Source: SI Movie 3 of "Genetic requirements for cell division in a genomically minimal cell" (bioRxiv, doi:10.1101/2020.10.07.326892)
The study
The authors work with synthetic bacteria derived from Mycoplasma mycoides, which have no cell wall. JCVI-syn3.0 has a genome cut down to 473 genes, and earlier static images showed that its cells vary in size and shape. The authors film such strains in microfluidic chambers sheltered from flow, and add or remove genes to study cell shape and division.

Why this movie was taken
It is a short, fast recording of living cells in one chamber, unlike the overnight growth movies. The strain is most likely JCVI-syn3.0, because the text cites the movie for it, but the caption does not name the strain. Single greyscale panel of transmitted light, with no fluorescent marker visible; the exact contrast method is not stated for this movie. The bright outline is the chamber wall. Chambers are about 3 µm deep, and their surfaces were typically coated to prevent cell adhesion. The printed clock runs from 0.0 to 29.5 s over 60 frames, about 0.5 s apart. No scale bar is visible.

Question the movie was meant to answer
Over half a minute, what movement, if any, do the cells and their parts show, relative to each other and to the chamber?

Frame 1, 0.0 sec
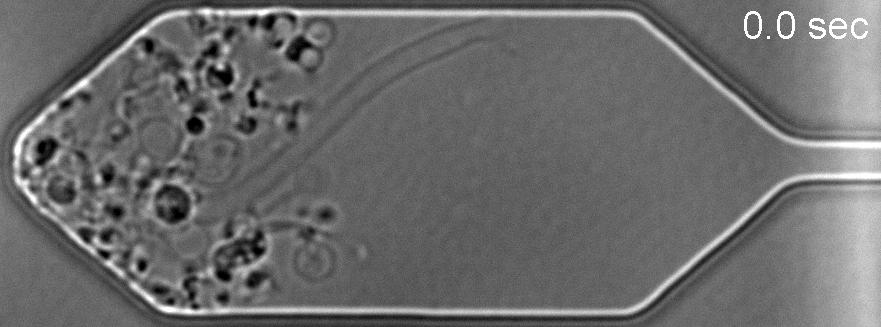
These are wall-less bacteria, most likely JCVI-syn3.0, whose only boundary is a lipid membrane. Without peptidoglycan, cell shape depends on membrane area, enclosed volume, osmotic balance and whatever proteins bend or constrict the membrane. From other work, syn3.0 lacks genes, including ftsZ, that were restored in syn3A to stabilise division (PMC9377704); M. mycoides cells without ftsZ divide and shape themselves abnormally (PMC10396959). JCVI-syn3.0 is described as non-motile (PMC9710875), so thermal agitation should dominate any movement; because the chamber is sheltered from flow, half a minute can show which parts are free, tethered or flexible, while being too short for much growth.

The population now fills the closed end of the chamber and is strikingly mixed. Small dense cells, some in chains or clumps, lie among larger round bodies. One, with uneven, dark contents, is about 2.6 µm across if this chamber matches the same-shaped, scale-barred one in the study's growth movie; that nearly spans the 3 µm depth. Pale thin-rimmed rings are probably vesicles or swollen cells with dilute cytoplasm, though defocus could also weaken their contrast. An elongated body holds or is covered by several dense granules, and a thin strand links nearby small bodies. Two faint, nearly parallel curves run far into the empty region: either long filaments or the edges of one membrane tube. A single frame cannot show what is attached or moving.

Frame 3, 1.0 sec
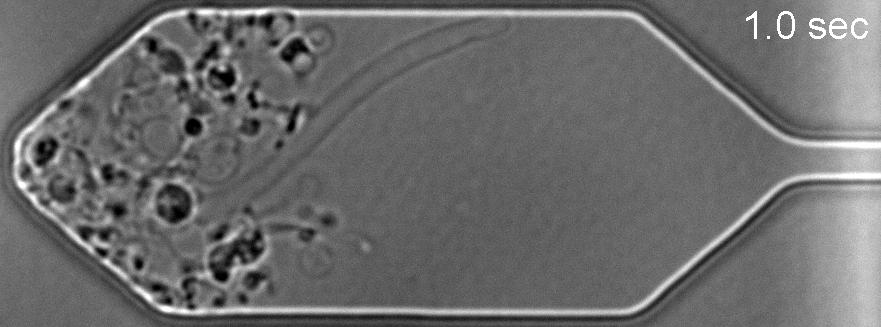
The cells and their parts are jiggling locally rather than travelling, as expected if thermal motion drives flexible, partly tethered bodies. The large mottled cell and the compact dense cell above it barely shift, while smaller bodies at the edge of the group move more. One small cluster beside the long tube goes from a diffuse clump to a sharp, rod-like profile with a dot at its end, probably a short chain tilting into focus rather than a new shape.

The two long curves now meet at a rounded end near the chamber wall, which favours one slender membrane tube with dilute contents over two separate filaments. Its tip was blurred at first, so this is probably focus or bending, not growth: one second is too short to add that much membrane. The granule-filled body shifts slightly and its outline flexes together with its granules, suggesting they are enclosed or attached. The stranded small bodies keep their spacing, consistent with a physical link.

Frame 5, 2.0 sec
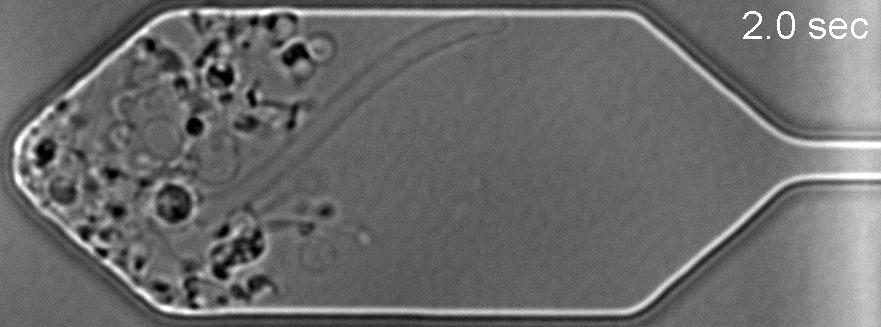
Thermal motion is now exposing thin connections between bodies that looked separate. The pale dot beyond the stranded cells, isolated a second ago, now sits at the end of a faint curved thread leading back toward them, so it is probably the tip of a flexible membrane filament swinging into focus. Likewise, a fine dark link runs between the rod-like chain beside the tube and a small neighbouring cell. It fades and returns while both stay in place, which suggests a persistent tether moving through focus rather than one breaking and reforming. Incomplete separation after division could leave such threads, but membrane pulled out between adhering cells could too.

The granule-filled body's outline and dense spots shift against one another, so its contents or attached cells are not locked rigidly together. By contrast, the large mottled cell keeps its internal pattern without visibly rotating, and the tube's rounded tip stays put, supporting focus or bending over growth.

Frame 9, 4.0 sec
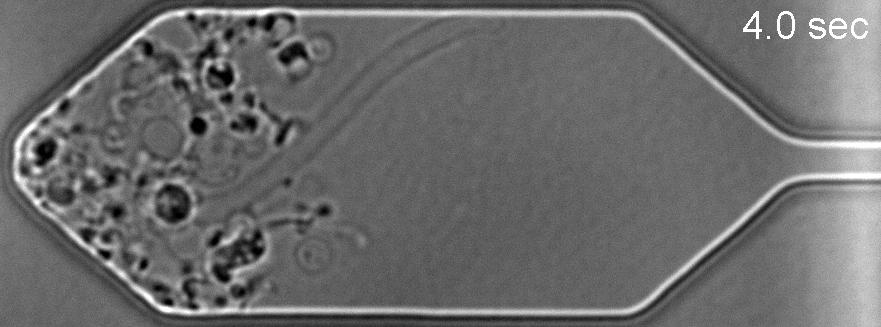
Thermal motion is now swinging small cells on their tethers, and the links hold. The rod-like chain beside the tube tilts and moves back toward its small neighbour within about a second, while the dark thread between them changes angle and looks shorter. A flexible strand pivoting, partly out of the focal plane, would do this without active contraction. The stranded bodies near the granule-filled cell likewise stay joined as their thread sharpens, and the pale filament tip beyond them remains nearby.

In the granule-filled body, the dense spots rearrange and the rim flexes, while a small dense cell alongside turns and shifts slightly away. That neighbour is therefore not rigidly fixed to it; the spots inside could be granules in fluid cytoplasm or enclosed small cells. The large mottled cell keeps its place and its internal pattern, so it is probably wedged or adhering.

The tube's far end fades while its shaft persists, more likely defocus or bending than retraction. A small dark body newly seen beside the tube probably moved into focus.

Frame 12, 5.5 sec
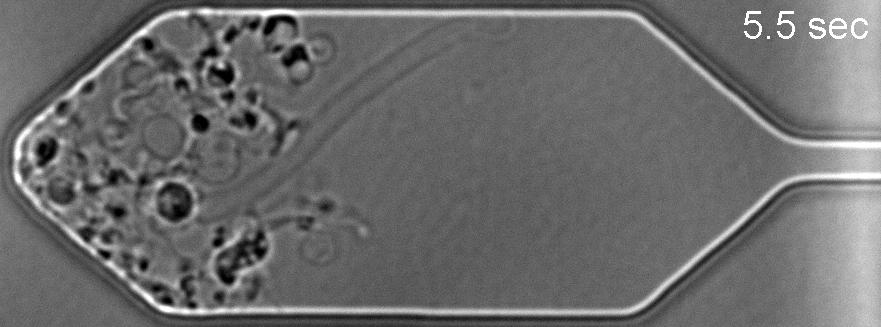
Thermal motion keeps tilting these bodies through the depth of the chamber, showing how they are built. The dense cell beside the granule-filled body, a single oval until 5.0 s, resolves into two touching dots by 5.5 s. It is probably a joined pair turning into view, since division within half a second is implausible. In the round vesicle beneath the pale-tipped thread, a dark spot changes place from one half-second to the next while staying inside the rim, which suggests a particle diffusing in dilute contents. The large pale ring near the compact dense cell, present from the start, keeps an even interior with no such spot.

The pale filament tip now joins the stranded cells through a nearly continuous curved thread, strengthening the case for one flexible tether. The rod-like chain beside the tube blurs and pales while staying near its neighbour, probably by swinging out of focus. The tube's rounded end faintly returns, arguing against retraction, and the small dark body beside the tube vanishes, fitting a free or loosely held particle. The large mottled cell keeps its internal pattern.

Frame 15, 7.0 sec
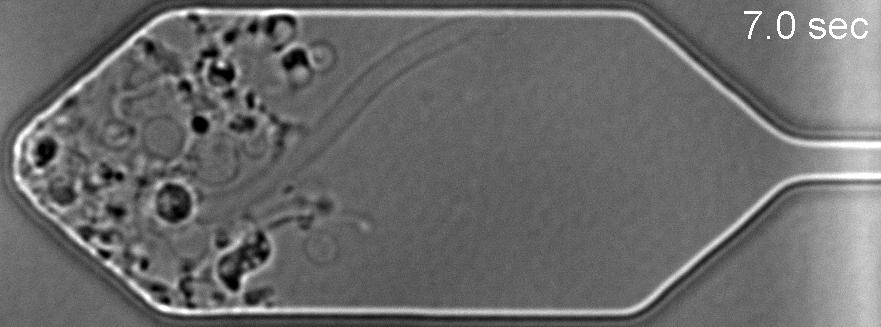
Thermal motion continues to reorient small cells in place. The chain beside the tube supports a persistent link: pale at 5.5 s, it returns by 6.0 s as a dark, branched profile joined to its neighbour, then blurs again by 7.0 s. The pair beside the granule-filled body merges into one uneven, then blurred profile, which fits a joined pair turning in depth rather than fusing. Left of the large mottled cell, a diffuse group likewise resolves into two touching dots.

The granule-filled body bends more clearly. A notch sharpens on its side while dense material gathers at its lower lobe, as a soft membrane without a wall would allow. Bending or turning is likelier than division, because no lobe separates.

Beside the strand near it, a second, fainter line runs parallel about 1 µm away toward a grey dot, so there may be two strands side by side; the filament tip remains nearby. In the round vesicle beneath, the dark spot is sharp at 6.0 s and still within the rim. The large tube's far end fades again while its shaft persists, consistent with defocus. The mottled cell holds its place and pattern.

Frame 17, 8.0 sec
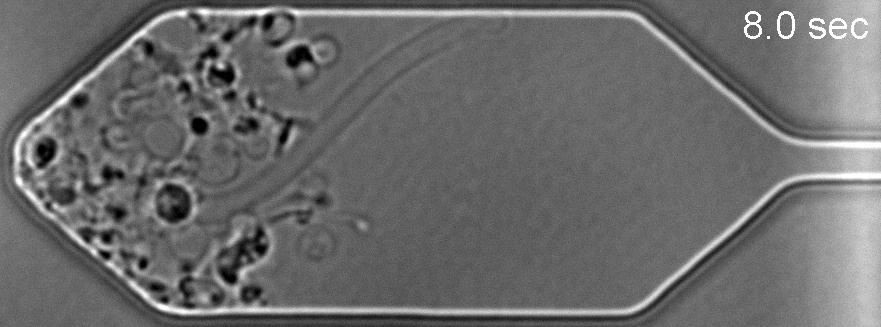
Small loose bodies are moving around larger membranes that hold their orientation. Beside the large pale ring, a dark spot lies at the right of a small vesicle's rim at 7.0 s, at its lower left by 7.5 s and, with a second spot, on its left by 8.0 s. A dark bar across the vesicle's middle keeps nearly the same angle from 7.5 to 8.0 s, so the vesicle is not turning as a whole; small cells or granules are probably passing around or over it, though which spot is which cannot be traced at this frame rate. The large mottled cell also keeps its pattern, as a held body should.

The chain beside the tube swings from a blurred, branched profile back into a sharp rod, still linked to its neighbour. A small dark cell touching the granule-filled body fades by 7.5 s, so it was probably outside that membrane. A pale rounded cap at the body's upper end, faintly visible since the first seconds, sharpens; it is either a bleb or an adjoining vesicle. The notch persists without separation.

The tube's outer shaft fades at 7.5 s while its rounded end remains faintly visible, then returns, favouring undulation through focus over retraction.

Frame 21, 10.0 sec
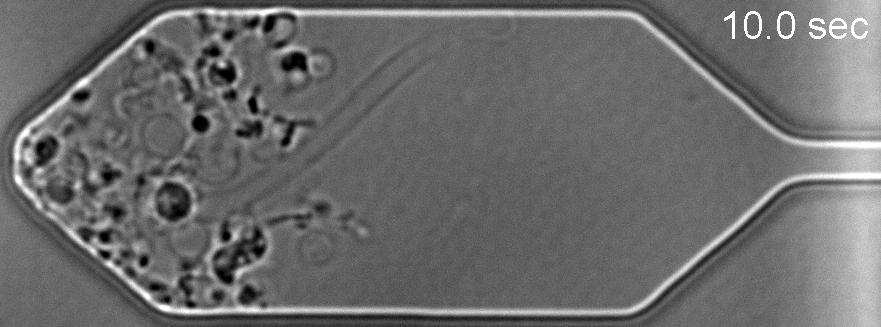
Thermal motion now reveals more of how these small cells are joined. The chain beside the tube is better described as a branched assembly than a simple rod: as it turns, a side arm sharpens opposite the link to its small neighbour. That link fades around 9.0–9.5 s and returns by 10.0 s, again fitting a tether passing through focus. The neighbour tightens into an oblong cell, and the nearby clump resolves into several touching dots, probably attached cells reorienting rather than dividing.

The filament beyond the stranded cells changes from a smooth thread to a row of small dots ending at its tip. These could be bodies strung along it coming into focus; membrane pearling is possible but unproven.

Near the upper wall, a dense cell moves about 0.6 µm between 8.0 and 10.0 s and carries both its pale lobes with it, so they are probably one body. It resembles the growth movie of a related strain, RGD6, in which dense caps holding the cytoplasmic marker sit on pale, marker-free vesicles. The tube's outer shaft fades while its rounded end stays faintly beside the wall, again arguing against retraction. The mottled cell remains fixed.

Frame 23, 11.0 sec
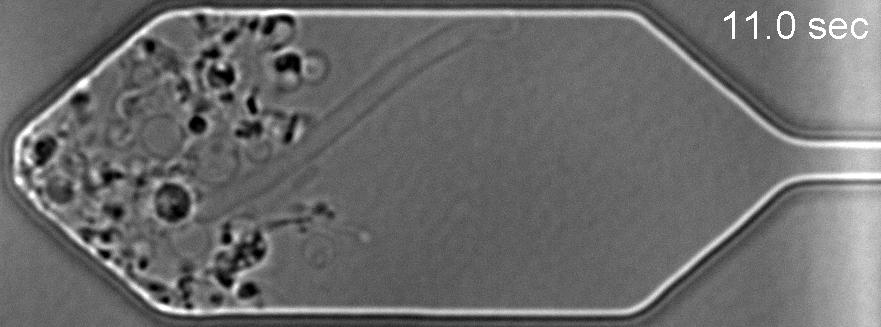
Thermal undulation, rather than a change in membrane shape, now best explains the filament beyond the stranded cells. Its row of dots becomes a smooth curved thread by 10.5 s, then fades by 11.0 s while the tip stays nearby. This weakens my earlier suggestion of pearling: separate small bodies or uneven focus along a flexing thread are likelier.

The branched assembly beside the tube swings upright and tilts back within a second. Its side arm disappears while the rod stays sharp, so the arm probably pivots out of focus, and the link to its neighbour weakens but remains traceable. The dense cell near the upper wall drifts slightly with both pale lobes, strengthening the case for attachment.

The tube's outer shaft returns as a gentle arch, with both edges bending together, as one flexible tube should. In the granule-filled body, the dense lower lobe breaks into distinct spots, probably through turning or internal rearrangement; no lobe separates.

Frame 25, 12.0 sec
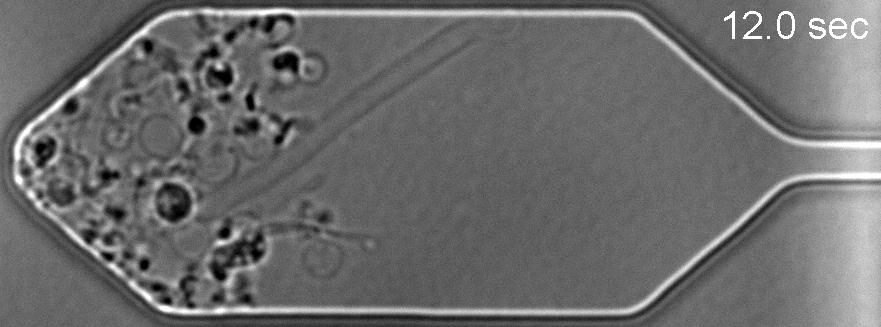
The thin filament beyond the granule-filled body now shows its layout more clearly: thermal bending brings it into view as one continuous, gently curved thread from beside that body to the pale tip. At 11.0 s the strand seemed to end at the cluster of small bodies, but by 12.0 s they lie to one side, so they are probably side-attached or merely nearby, not links in the chain as I suggested. Its base broadens and shows two close edges, which would fit a narrow membrane tube, or simply defocus.

The large tube relaxes from an arch toward a straighter course, both edges moving together and about 1.5 µm apart. Its outer shaft now lies roughly 0.8 µm farther from the upper wall than in the first seconds, so a slow sideways swing underlies the quicker undulation. The rod beside it tilts progressively over the second. A dense cell slides a short way along the sloping upper wall, so it is not firmly stuck there.

The granule-filled body's outline smooths while its dense lower lobe stays joined, again suggesting flexing. Its lower neighbour blurs as a pale vesicle beneath the filament becomes clearer, both probably through focus.

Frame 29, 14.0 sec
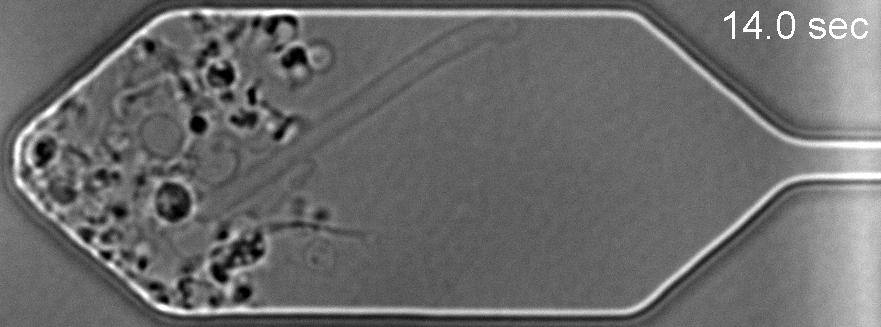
Thermal motion is exposing more thin-walled membrane structures, suggesting the large tube is not the only elongated form here. A short, finger-like body with paired edges and a rounded end emerges between that tube and the thin filament by 13.5 s and sharpens by 14.0 s. In the first seconds a faint round outline lay at this place, so it may be one flattened or stretched vesicle turning from face-on to edge-on; a short tube entering focus is the alternative. The large tube arches again with its rounded end visible, as reversible bending predicts.

The rod beside it breaks into dots at 12.5 s, re-forms upright by 13.0 s, then tilts, fitting a chain of joined cells. Its link now looks like a continuous thread reaching toward the oblong neighbour. Near the upper wall, the dense cell and its pale lobes shift together, further supporting attachment.

The small bodies beside the filament cross its line at 13.5 s, then sit clear of it, so any attachment is loose. In the round vesicle beneath, a dark spot is central at 12.5 s and off-centre at 14.0 s, always inside the rim. The large mottled cell stays fixed.

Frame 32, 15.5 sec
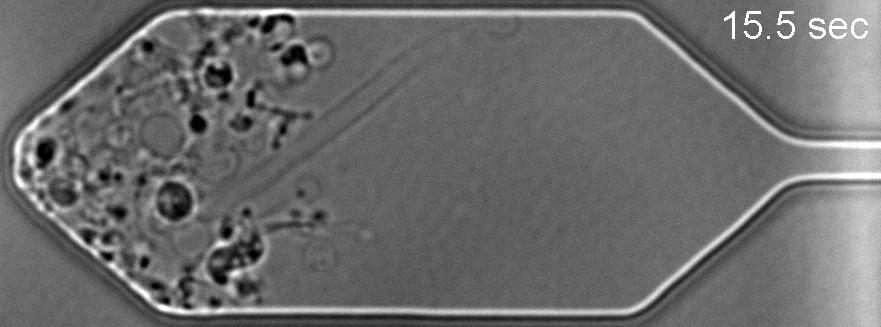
Thermal motion is turning joined cells as units and showing how they connect. Beside the tube, the oblong neighbour's link now appears as a nearly straight thread running to a small dot, with the dotted chain hanging from it as a side branch. This layout emerges by 15.0 s and persists at 15.5 s, strengthening the case for a branched assembly on a thin tether. Left of the large mottled cell, two touching dots merge into one slanted profile and then resolve again, as a pair turning in depth would; the mottled cell barely moves.

The short finger-like body gives way after 14.5 s to a faint round outline at the same place, which favours one soft vesicle turning or rounding up over a tube leaving focus. Beside it a small dark body travels about 1.7 µm between 15.0 and 15.5 s, far enough to be freely diffusing. In the vesicle below the filament, by contrast, the dark spot shifts but stays enclosed.

The large tube straightens from its arch, and its outer shaft then fades while a faint rounded end remains, again arguing against retraction. The thin filament's outer half also fades, leaving its pale tip apparently isolated.

The granule-filled body curves into a bean shape with its spots still inside one sharp rim, which favours enclosed contents over cells merely lying on top.

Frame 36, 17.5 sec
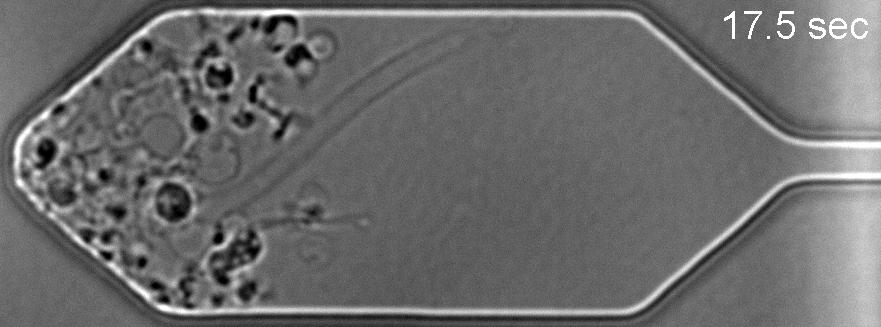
Thermal bending now bows the whole large tube. Nearly straight through 16.5 s, it arches by 17.0 s and takes a gentle S-shape by 17.5 s. Its edges stay parallel and evenly spaced, as expected if one soft membrane tube bends without pinching or swelling. Its outer shaft returns with the arch, again favouring movement through focus over regrowth.

The branched assembly beside it pivots at its junction: the hanging dotted chain becomes a sharp rod lying across the thread's end by 16.5 s, making a T. The thread persists, so it probably acts as a flexible tether.

The thin filament reconnects visibly to its pale tip by 17.0 s, showing that the tip was not isolated. The small dark wanderer reaches the bodies beside the filament at 16.0 s and can no longer be told apart from them. The faint round outline above the filament persists, so the earlier finger did not simply drift off. In the vesicle beneath, the rim sharpens at 16.5 s and fades by 17.5 s, and a dark spot crosses from one side to the other between 16.5 and 17.0 s without leaving it: probably an enclosed granule or tiny cell.

The granule-filled body becomes more compact while its spots stay enclosed, and it does not divide. The large mottled cell keeps its place and pattern.

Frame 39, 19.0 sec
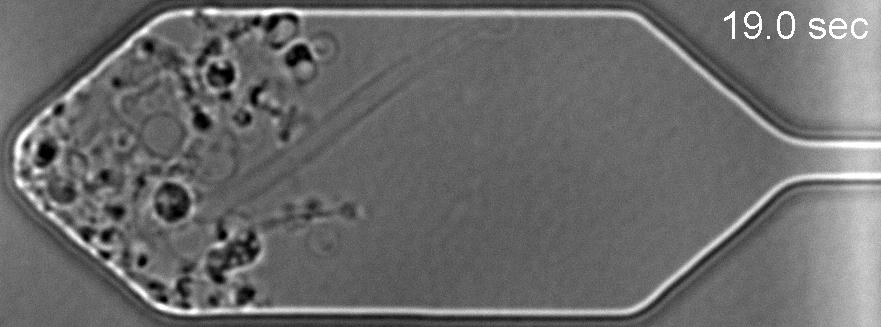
A small cell or particle probably diffuses freely through the medium here, unlike the tethered bodies around it. At 18.5 s a dark dot appears in open space above the thin filament, and by 19.0 s it is gone while a dark body sits near the filament's tip, about 2.4 µm away. Diffusion could carry a particle a few tenths of a micron wide that far in half a second, so it may have met the filament; alternatively, two different bodies passed through focus. Contact does not establish adhesion.

The large tube straightens at 18.0 s, arches at 18.5 s, then bends gently again with its rounded end visible by the wall. Reversals within half a second fit thermal undulation of a very soft membrane. The branched assembly changes from a T to a forked shape with a dotted hanging chain, then blurs, still pivoting at its junction.

The granule-filled body stays bean-shaped and undivided, and the mottled cell keeps its pattern, so it is still not visibly rotating.

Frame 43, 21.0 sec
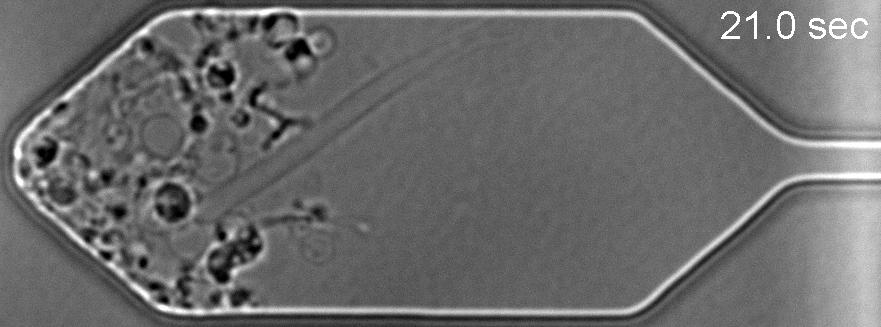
Thermal motion is shuffling particles inside a thin-walled body while its rim stays in place. Beside the large pale ring, a small vesicle shows one main dark spot at 19.0 s, then two or three in changing positions, within a faint round outline. Granules or tiny cells are probably diffusing in dilute contents, although spots passing above or below it remain possible.

The dark body at the thin filament's outer end resolves into two or three dots at 19.5 s, so it is probably a short chain or loose group, and by 20.0 s it is gone, leaving the usual pale tip; that meeting produced no visible lasting adhesion. The small bodies along the filament bunch partway out, again suggesting loose association. Above them the short finger-like profile briefly reappears at 20.5 s, so that vesicle changes its outline reversibly.

The branched assembly turns from a blurred T into a sharp Y by 21.0 s, the clearest view yet of three arms meeting at one junction on its tether. The granule-filled body's lower lobe clears to a pale centre with a dense cap, probably through turning or granule movement; both lobes remain joined. The large tube bends only gently, its edges parallel, and the mottled cell keeps its pattern.

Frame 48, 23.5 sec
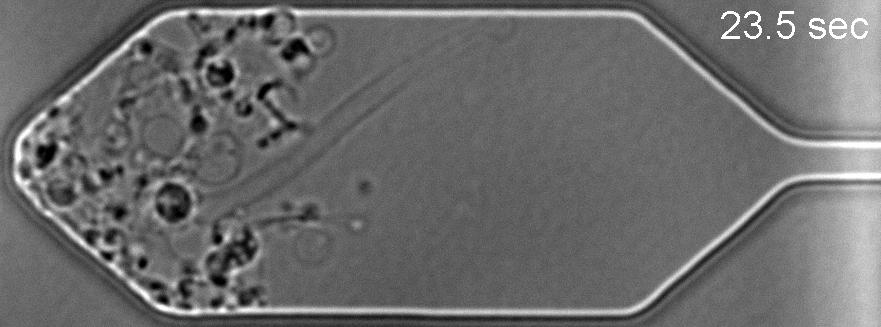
Thermal motion carries a small, apparently free body through open medium near the thin filament's tip. It is a faint smudge at 22.0 s, moves slightly outward, splits into two small dots just above the tip at 23.0 s and is one distinct dark dot by 23.5 s, farther out. Its steps of about 1 µm per half-second suit a submicron body diffusing in water; the two dots suggest a joined pair or short chain turning in depth. It stays clear of the tip, and it could be the wanderer seen near 19 s, though its identity cannot be traced.

Between the large pale ring and the large tube, a thin-walled vesicle sharpens into a complete rim, pinched on one side where a small dot sits. That dot and a larger grey spot nearby keep their places, so they are probably fixed to the membrane or lie over it, unlike the roaming spots in other vesicles. The pale cap on the granule-filled body also remains, so this is probably a lasting bleb or adjoining vesicle; the body remains undivided.

The branched assembly keeps its straight tether while one arm swings and resolves into dots, supporting a chain of joined cells. The large tube straightens, arches slightly and eases again with its rounded end visible, while the mottled cell holds its place.

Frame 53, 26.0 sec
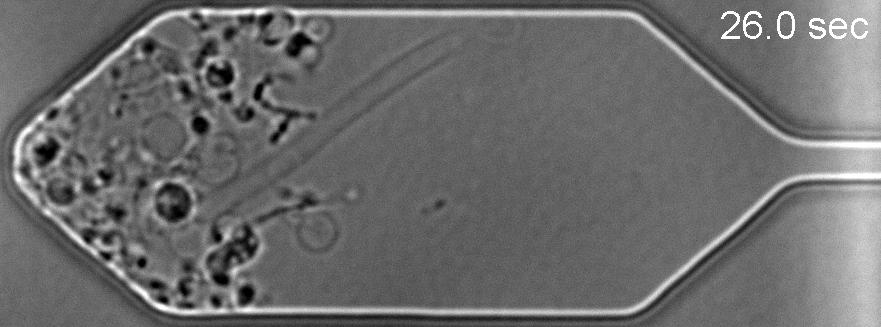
Thermal motion bends the branched assembly's tether as well as pivoting its arms. The thread, nearly straight at 23.5 s, curves near the oblong neighbour by 25.0 s, while the hanging dotted chain steepens and the third arm is clear beyond the junction by 26.0 s. All three arms stay joined, so the thread is probably a flexible membrane strand rather than the stiff link its straight profile suggested.

The thin filament swings about 2 µm toward the large tube, its tip rising progressively after 24.0 s. Small bodies along its outer half move the same way, which favours at least partial attachment over mere crossing. The vesicle beneath sharpens into a complete rim, probably through focus, with its dark spot still inside.

In open medium, the earlier wanderer fades near the filament's tip by 25.0 s. A dark dot well beyond it at 25.5 s lies some 4.6 µm farther on, about four times a typical half-second step, so it is probably a different free body. It looks like two unequal dots by 26.0 s, perhaps a pair of cells turning into view.

In the granule-filled body, a bright cleft separates the dense lower lobe from the rest at 25.0 s and is gone by 25.5 s. The lobe is therefore probably a soft extension, or a cell pressed against the body, tilting briefly; nothing divides. The mottled cell stays put.

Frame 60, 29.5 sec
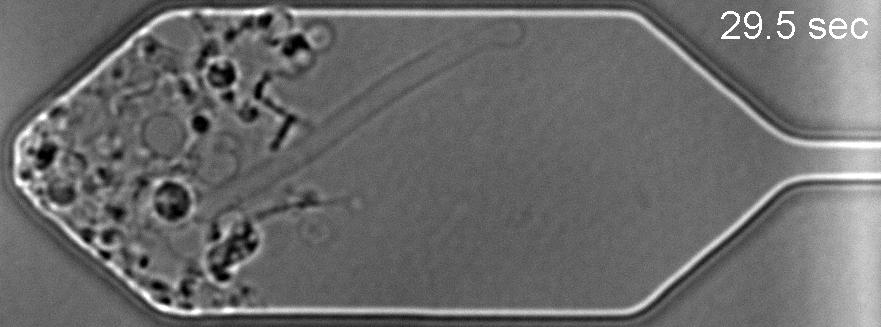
Thermal motion still tumbles the free body in open medium and bends the tethered structures, with no directed travel. The wanderer goes from two unequal dots to a compact smudge, then to a curved group of about three dots by 27.0 s and a loose row by 28.0 s, before nearly vanishing. It is therefore probably a short flexible chain rather than the pair I proposed, turning and diffusing out of focus.

The large tube bends gently to and fro, and its rounded end returns clearly within about 1 µm of where it first showed. Bending and defocus therefore account for its disappearances, with no clear growth or retraction. The branched assembly's third arm fades by 29.5 s while the dotted chain sharpens into a rod on its tether, still pivoting. The thin filament's tip dips back slightly but stays some 3 µm nearer the tube than at the start, so part of its swing is slow.

The granule-filled body flexes but never separates. The mottled cell has stayed within about a quarter of a micron and a few degrees throughout. A free sphere of its size in water should wander more than a micron and turn by tens of degrees in this time, so it is held, probably wedged in the shallow chamber or bound to neighbours. Attachment and crowding, not motility, seem to determine what moves.

